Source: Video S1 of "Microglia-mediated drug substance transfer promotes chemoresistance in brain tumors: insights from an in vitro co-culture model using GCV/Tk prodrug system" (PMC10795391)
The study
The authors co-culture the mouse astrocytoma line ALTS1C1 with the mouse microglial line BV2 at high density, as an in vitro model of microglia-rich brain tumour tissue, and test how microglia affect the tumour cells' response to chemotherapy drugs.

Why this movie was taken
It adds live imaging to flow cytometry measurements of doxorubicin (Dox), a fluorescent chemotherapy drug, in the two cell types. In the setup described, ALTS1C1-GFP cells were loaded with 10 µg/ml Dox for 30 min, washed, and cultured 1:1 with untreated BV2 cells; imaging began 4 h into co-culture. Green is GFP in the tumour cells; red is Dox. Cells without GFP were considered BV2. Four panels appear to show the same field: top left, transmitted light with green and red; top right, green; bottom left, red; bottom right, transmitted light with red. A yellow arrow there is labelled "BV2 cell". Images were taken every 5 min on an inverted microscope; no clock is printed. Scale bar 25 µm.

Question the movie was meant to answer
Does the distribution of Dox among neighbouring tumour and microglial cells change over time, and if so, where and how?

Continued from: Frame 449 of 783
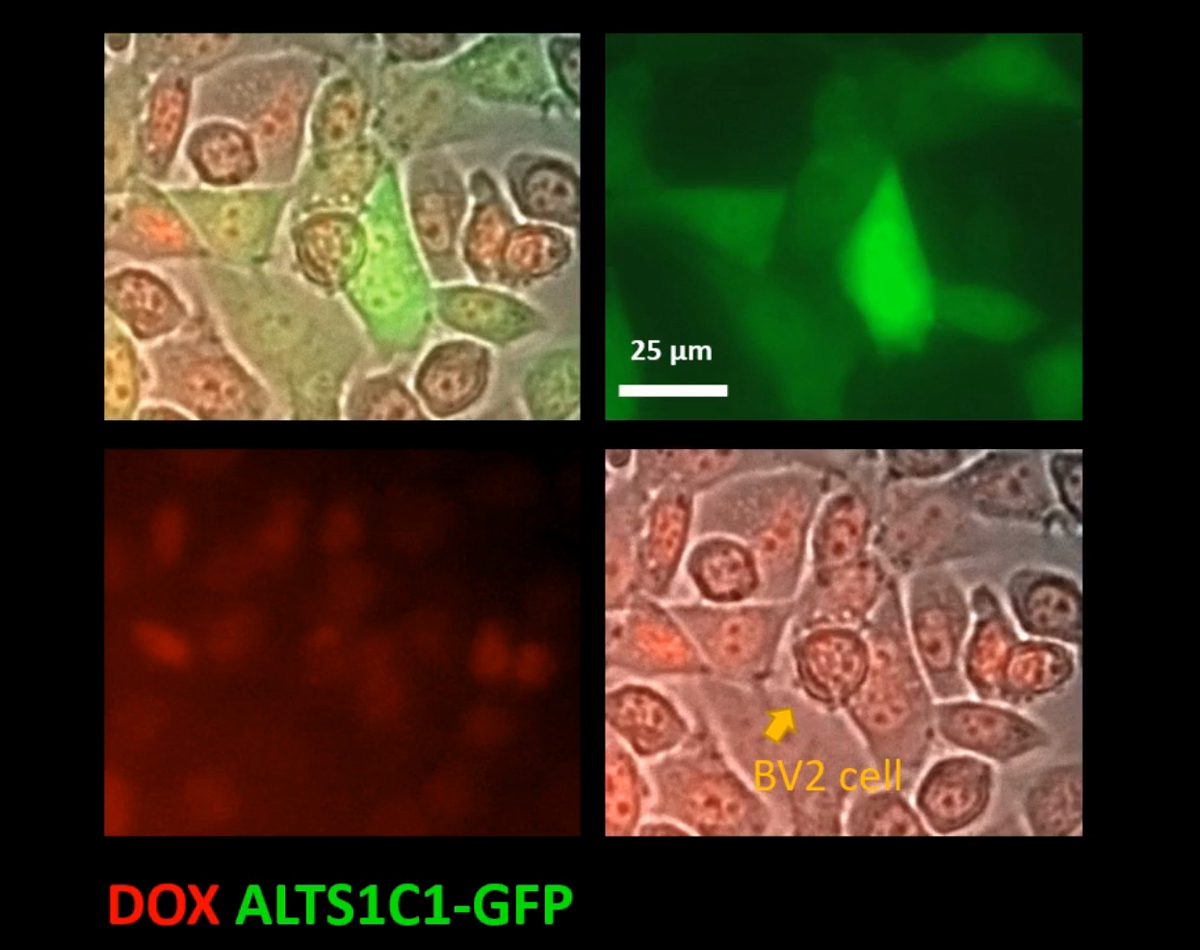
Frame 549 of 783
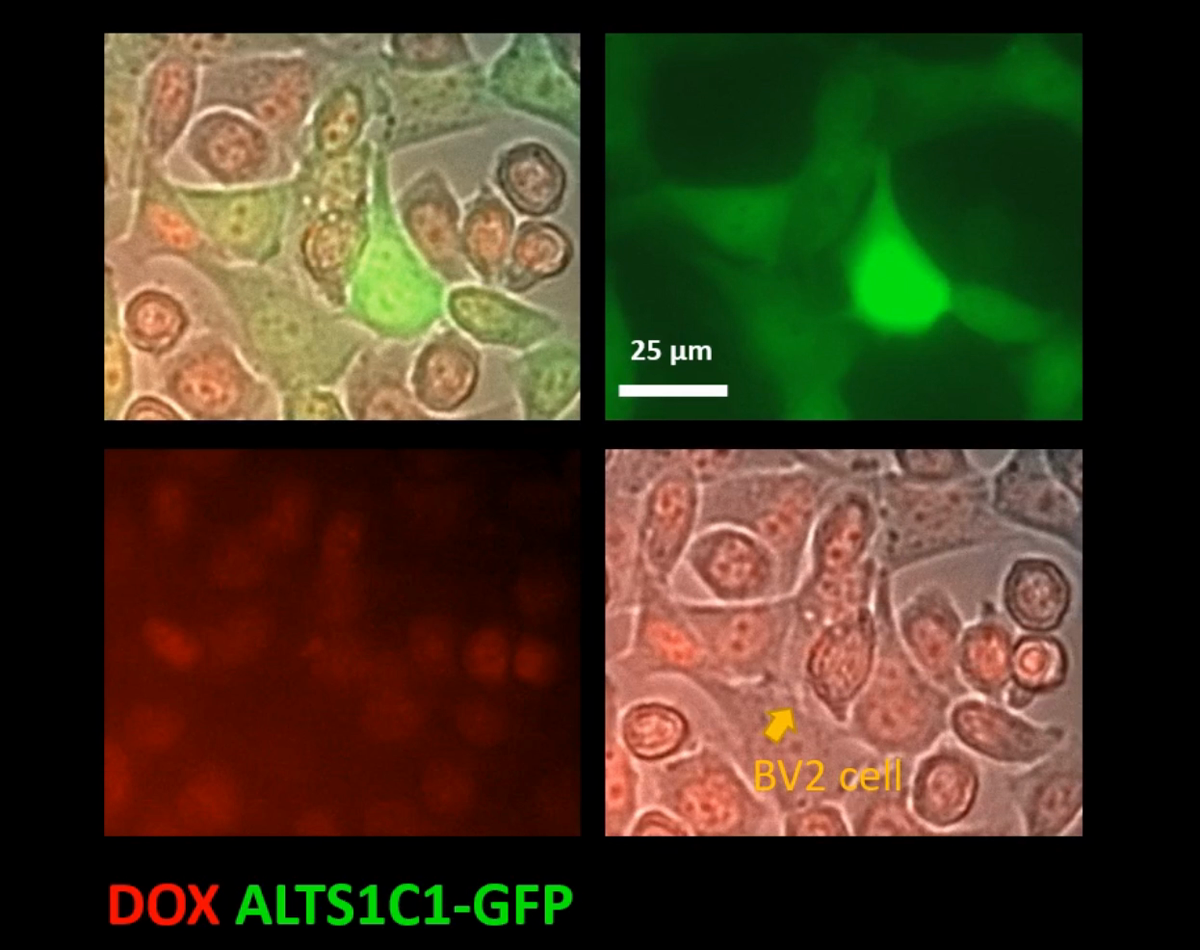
The arrowed BV2 cell stays attached to the bright ALTS1C1 cell while it reorganises: it lengthens along the flank, then turns granular and ruffled and draws out a lower tip. This is still the replay, so it adds detail on order but no independent evidence. Its Dox remains a weak patch that drops once with the field-wide focus change and then recovers slowly, which argues against a burst of uptake, such as swallowing a drug-rich fragment, and fits slow gain.

The dim-GFP cell directly above it, probably an ALTS1C1 cell, stretches downward so that its lower pole overlies the BV2 cell's upper half. Its Dox becomes visible as a column continuous with the oval nucleus beyond, but it does so in the same step as the focus change, so reshaping and optics explain this better than drug gain.

Several GFP-poor cells, including one to the lower left and one beyond the Dox-rich pair, acquire sharp rims without blebbing. The rims appear in that same step and are therefore partly optical; the lower-left cell still narrows afterwards, so if it is a microglial cell, some real contraction is likely. The bright tumour cell thins its apex and keeps its GFP.

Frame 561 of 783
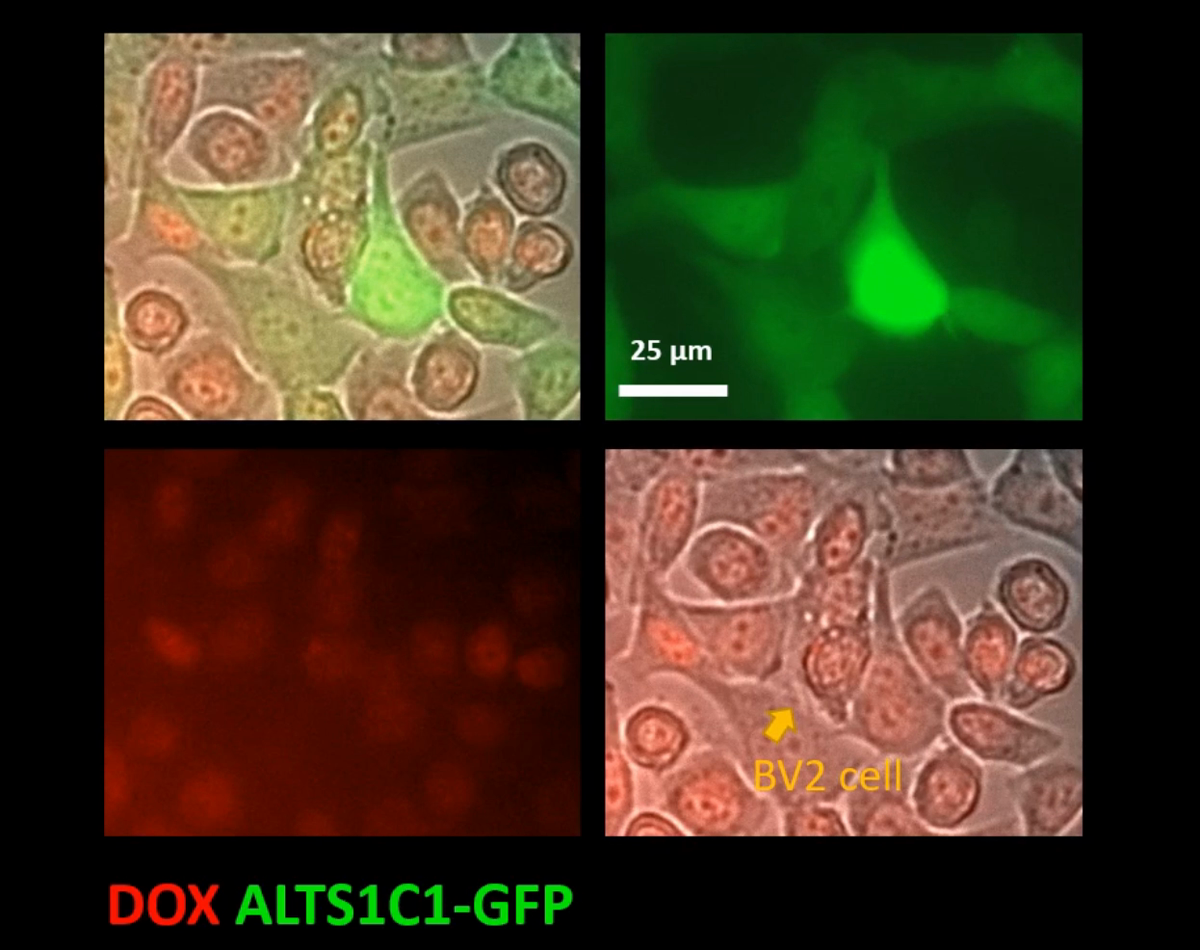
The arrowed BV2 cell tightens into a rounder, granular body and narrows its lower tip into a short, ruffled process, while remaining against the bright ALTS1C1 cell. Cortical contraction with local actin protrusion would explain this. It is still the replay, so it adds no independent evidence of transfer.

The BV2 cell's diffuse Dox does not change measurably over this single step, although the body shrinks. The separate spot at its upper rim persists and looks slightly brighter and more compact, as a vesicle or particle would if it came into better focus. Neither points to new uptake here.

The bright tumour cell keeps its GFP and leaves fine processes at its base, beside the dimmer GFP neighbour, probably retraction fibres where adhesions are releasing. In the Dox-rich pair, the refractile cell relaxes from a sphere into an angular shape and keeps its drug, so its shape changes without obvious efflux. No discrete GFP-bearing fragment appears in the BV2 cell.

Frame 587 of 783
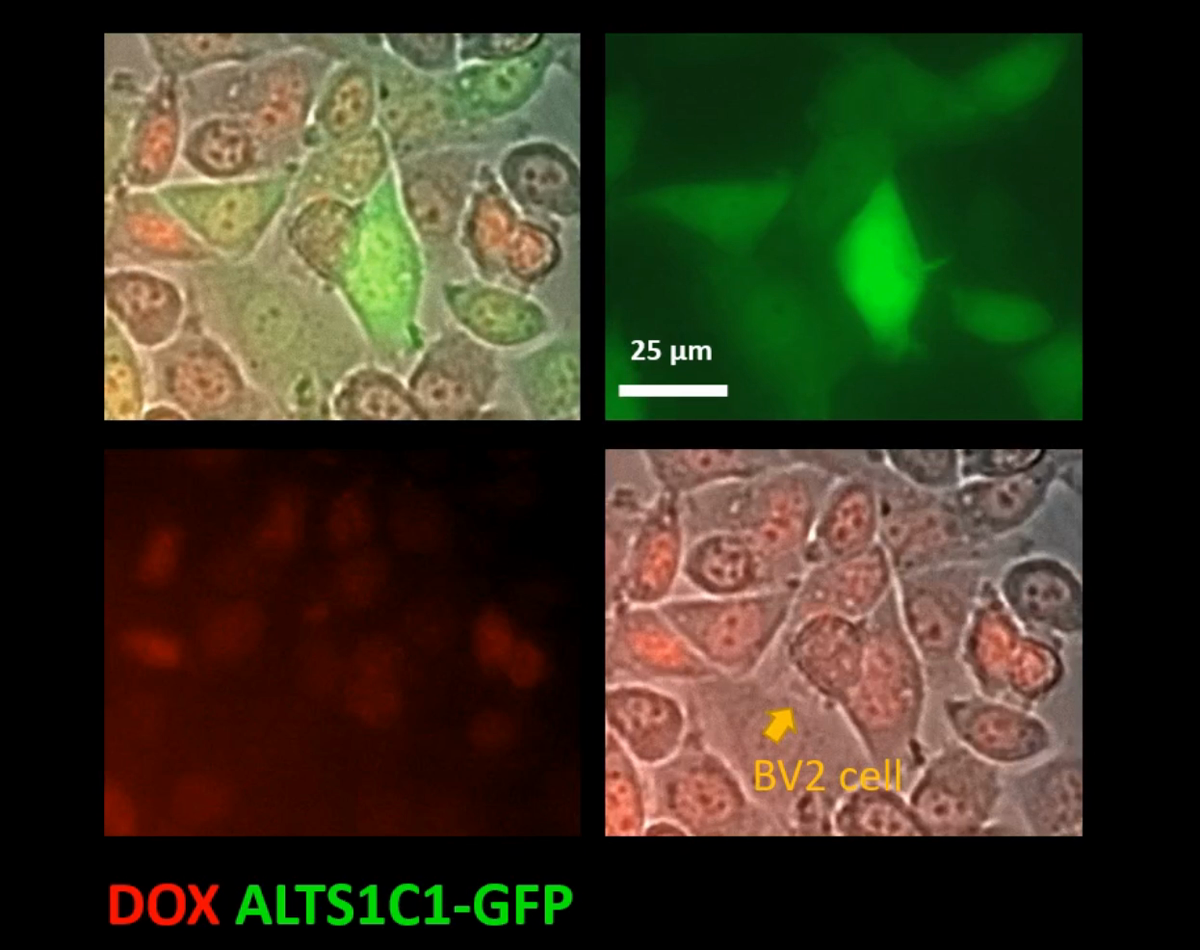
The cells have not changed abruptly: the recording has restarted a third time, with the four views resetting one after another. The sudden dimming of Dox is therefore not efflux, and the end can only be compared with the start again.

At the start, the arrowed BV2 cell's interior holds only weak, diffuse drug. By the end it is compact and granular, with about half as much Dox again above the local haze. The GFP-poor cells to its lower left and beyond the bright ALTS1C1 cell also go from faint to visible, about doubling. That pattern favours uptake of drug released by neighbours, though rounding and focus contribute, and it is the same evidence replayed. The strongly Dox-positive pair is dimmer at the end, but only since the focus change, so release from it is not shown. The dim-GFP cell above the BV2 cell already has nuclear Dox with dark nucleoli at the start, so it is not a new recipient.

After the restart, the BV2 cell begins sliding up the tumour cell's flank again, with no discrete GFP fragment inside.

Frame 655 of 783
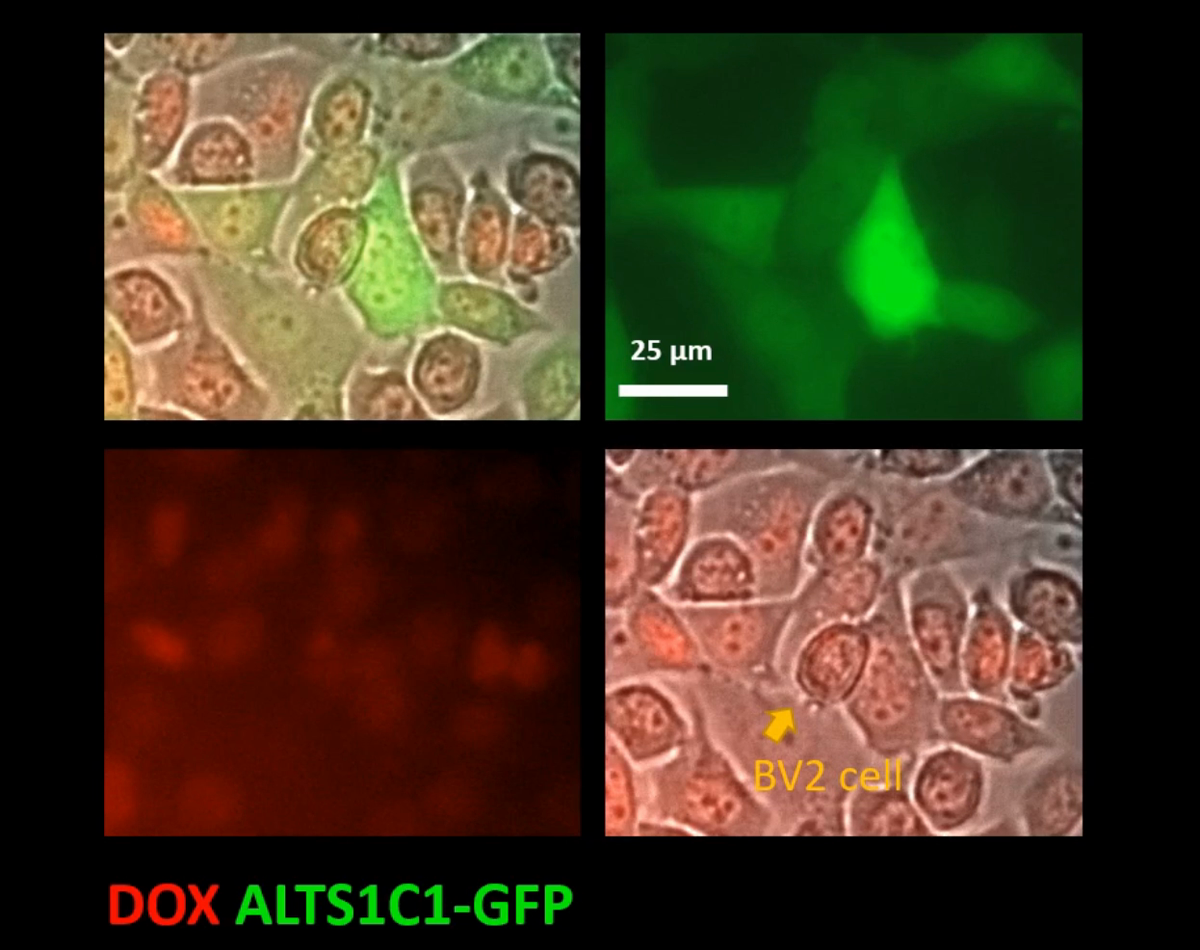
The arrowed BV2 cell moves first and the bright ALTS1C1 cell repositions later, again with no burst of drug transfer. The shapes match the opening sequence, so this fourth pass adds detail on the order of events, not independent evidence. The BV2 cell slides up the flank, rounds into a granular disc, then settles back as a smoother oval. Its interior Dox climbs gradually through all of these shapes, as slow uptake would; rounding alone would have peaked with the disc.

The small Dox spot starts just above the BV2 cell's rim, falls inside it as the cell climbs, and shifts down about 7 µm as the cell settles, keeping its place behind the rim. This is what capture by, or attachment to, the BV2 cell would give. The lower pole of the dim-GFP cell above shifts down too and still covers the spot, so a vesicle inside that cell remains possible.

The tumour cell loses its side process early. Its lower foot then lengthens and retracts, and the base broadens against the dimmer GFP neighbour, probably through adhesion turnover. The Dox-rich pair stays apposed until it separates at the end, both cells retaining drug. No discrete GFP fragment appears in the BV2 cell.

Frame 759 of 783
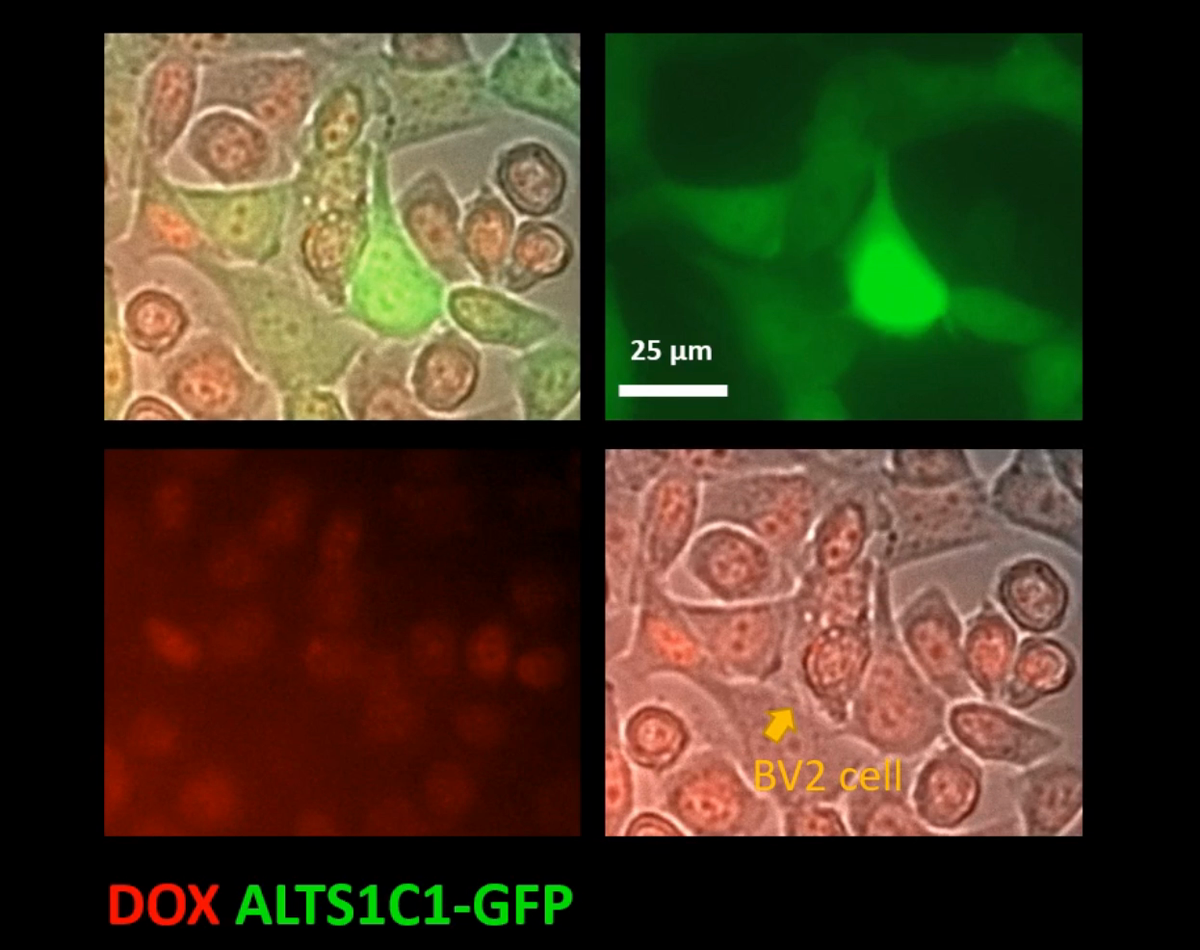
The arrowed BV2 cell again reorganises more than it gains drug, changing from a smooth oval to a granular body with a ruffled lower tip while held against the bright ALTS1C1 cell. This is the same sequence replayed, so it adds no independent evidence. Its diffuse Dox falls once with the focus change and then recovers slowly, and the separate spot at its upper rim persists, with no discrete GFP fragment inside. Slow uptake remains possible; bulk engulfment is not seen.

The tumour cell draws its apex into a thin strand as its base rounds up, probably by cortical contraction while its upper attachment holds. The refractile member of the Dox-rich pair rounds and relaxes three times, retaining drug.

Early in the interval the focus changes in one step, and nuclei then show crisper edges and nucleoli. Dox-rich nuclei dim in that step and mostly do not go on fading, so their loss is better explained by optics than by release. Several GFP-poor cells, in contrast, keep gaining Dox after it, while clearly GFP-positive nuclei stay nearly flat. Focus alone does not give that, so redistribution into poorer cells stays the best-fitting reading, though not proven.

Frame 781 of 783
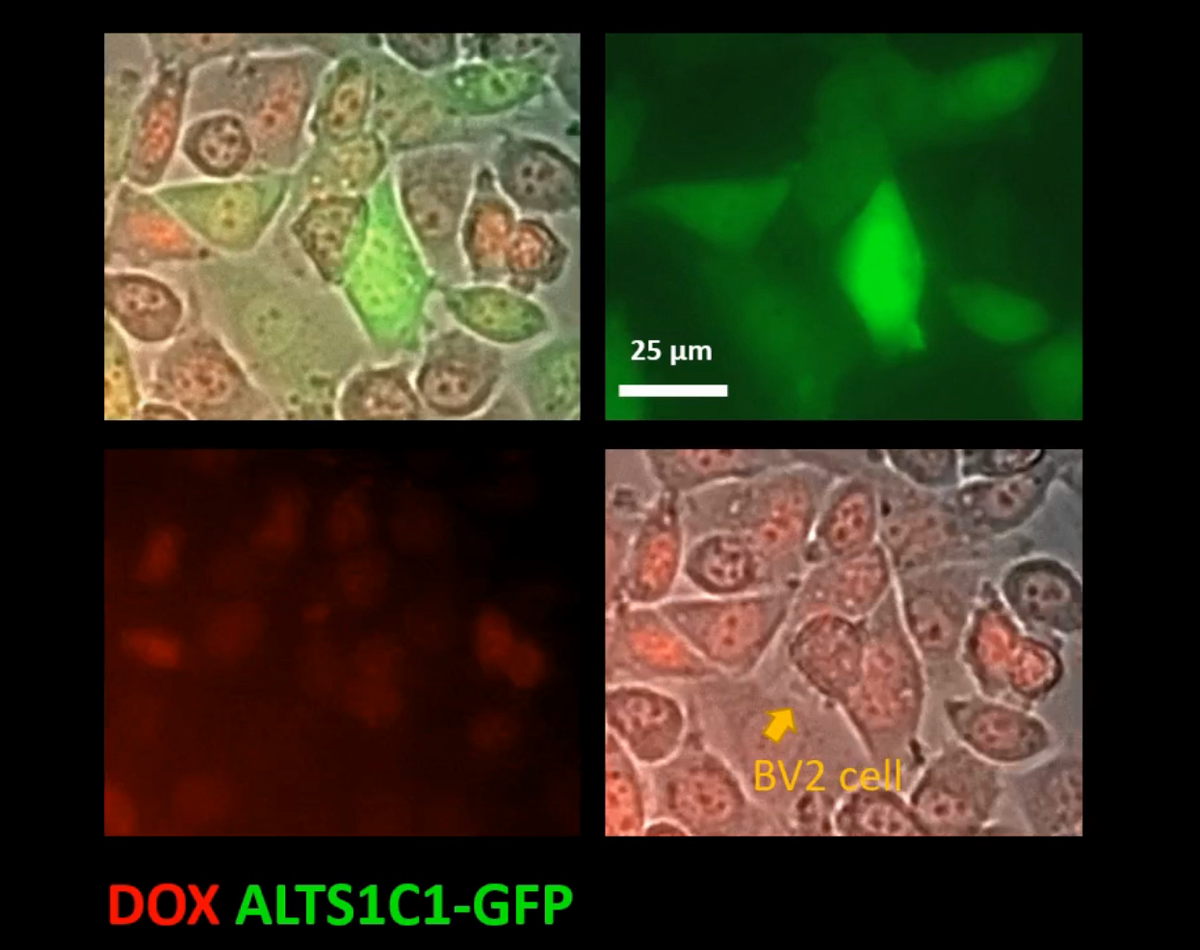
The cells have not suddenly changed: the recording has restarted a fourth time, first in the GFP views and then in the Dox views, so the abrupt darkening is not drug efflux. This offers the same end-to-start comparison, not new evidence.

In real order, over about 75 min, the arrowed BV2 cell goes from broad and weakly above background to compact and granular, with about 1.5 times the diffuse Dox. GFP-poor cells to its lower left and beyond the bright ALTS1C1 cell roughly double. In the cell beyond the tumour cell, the late Dox looks nuclear, as expected if drug released by neighbours binds DNA; haze alone would not give that pattern, and its gain runs both before and after the focus change.

The small spot near the BV2 cell is present throughout, so it is not part of this gain. The Dox-rich pair ends dimmer, but mainly through the focus step. Gradual uptake by poorer cells is therefore the best-fitting reading, with donor and route unresolved and no discrete GFP-bearing fragment visible inside the BV2 cell.

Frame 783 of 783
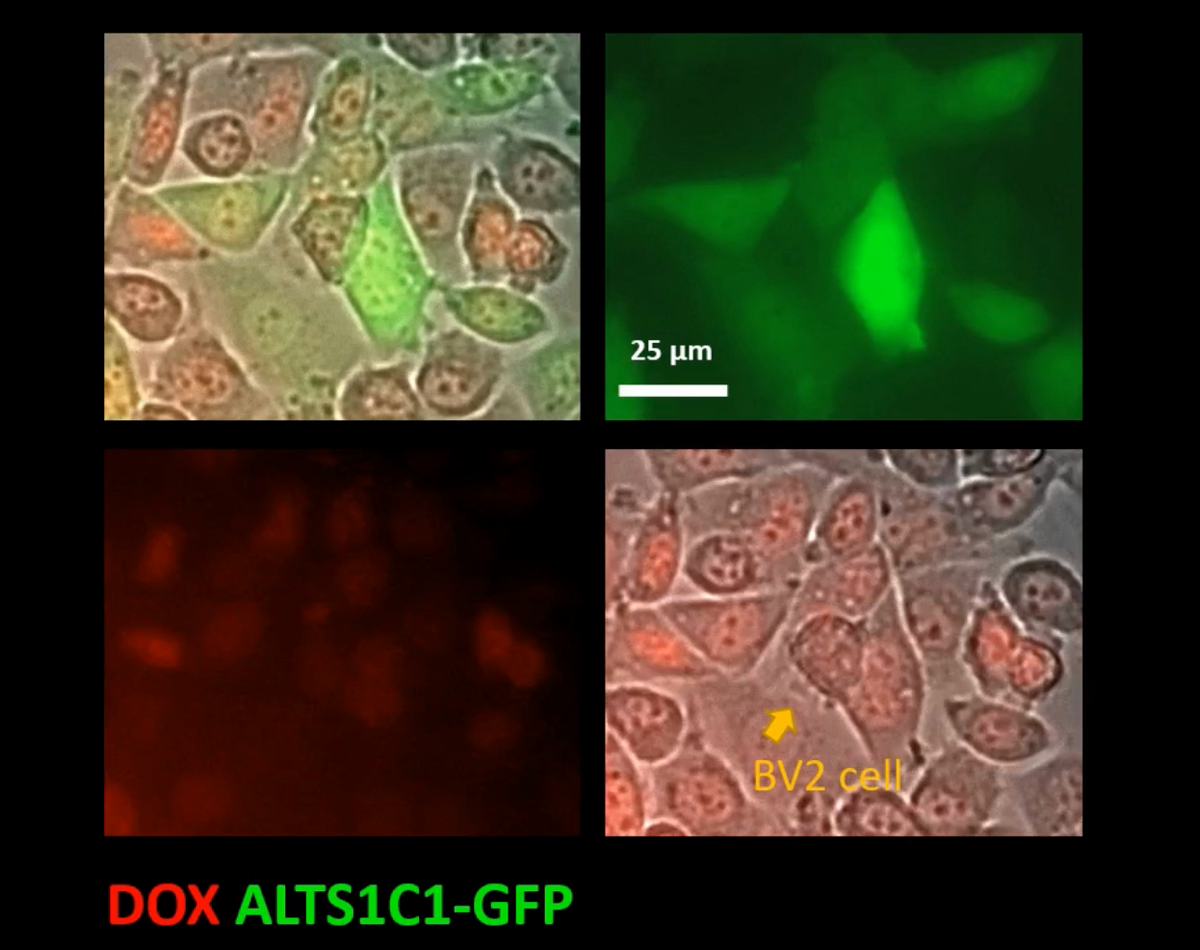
The cells have no time to change here: no new image was recorded between these two frames, and every view holds the same moment. The arrowed BV2 cell stays pressed against the bright ALTS1C1 cell, with GFP and Dox in the same places, but this stillness says nothing about how firmly drug is held.

The BV2 cell already has a dark rim and a mottled interior at this early point of the replayed sequence, so my earlier contrast between a smooth cell at the start and a granular one at the end was overstated. The small Dox patch lies along its upper border with the dim-GFP cell above, and could belong to either.

Taken together, the movie fits a slow, modest movement of Dox into initially weak, GFP-poor cells, including the arrowed BV2 cell, while clearly GFP-positive nuclei hold nearly steady. The fading of the strongest pair coincides mainly with a focus change, so the donor cells are not identified. No engulfment of GFP-bearing material was visible, although an overlapping dim-GFP cell would hide small fragments, and release into the medium cannot be separated from transfer at contacts.

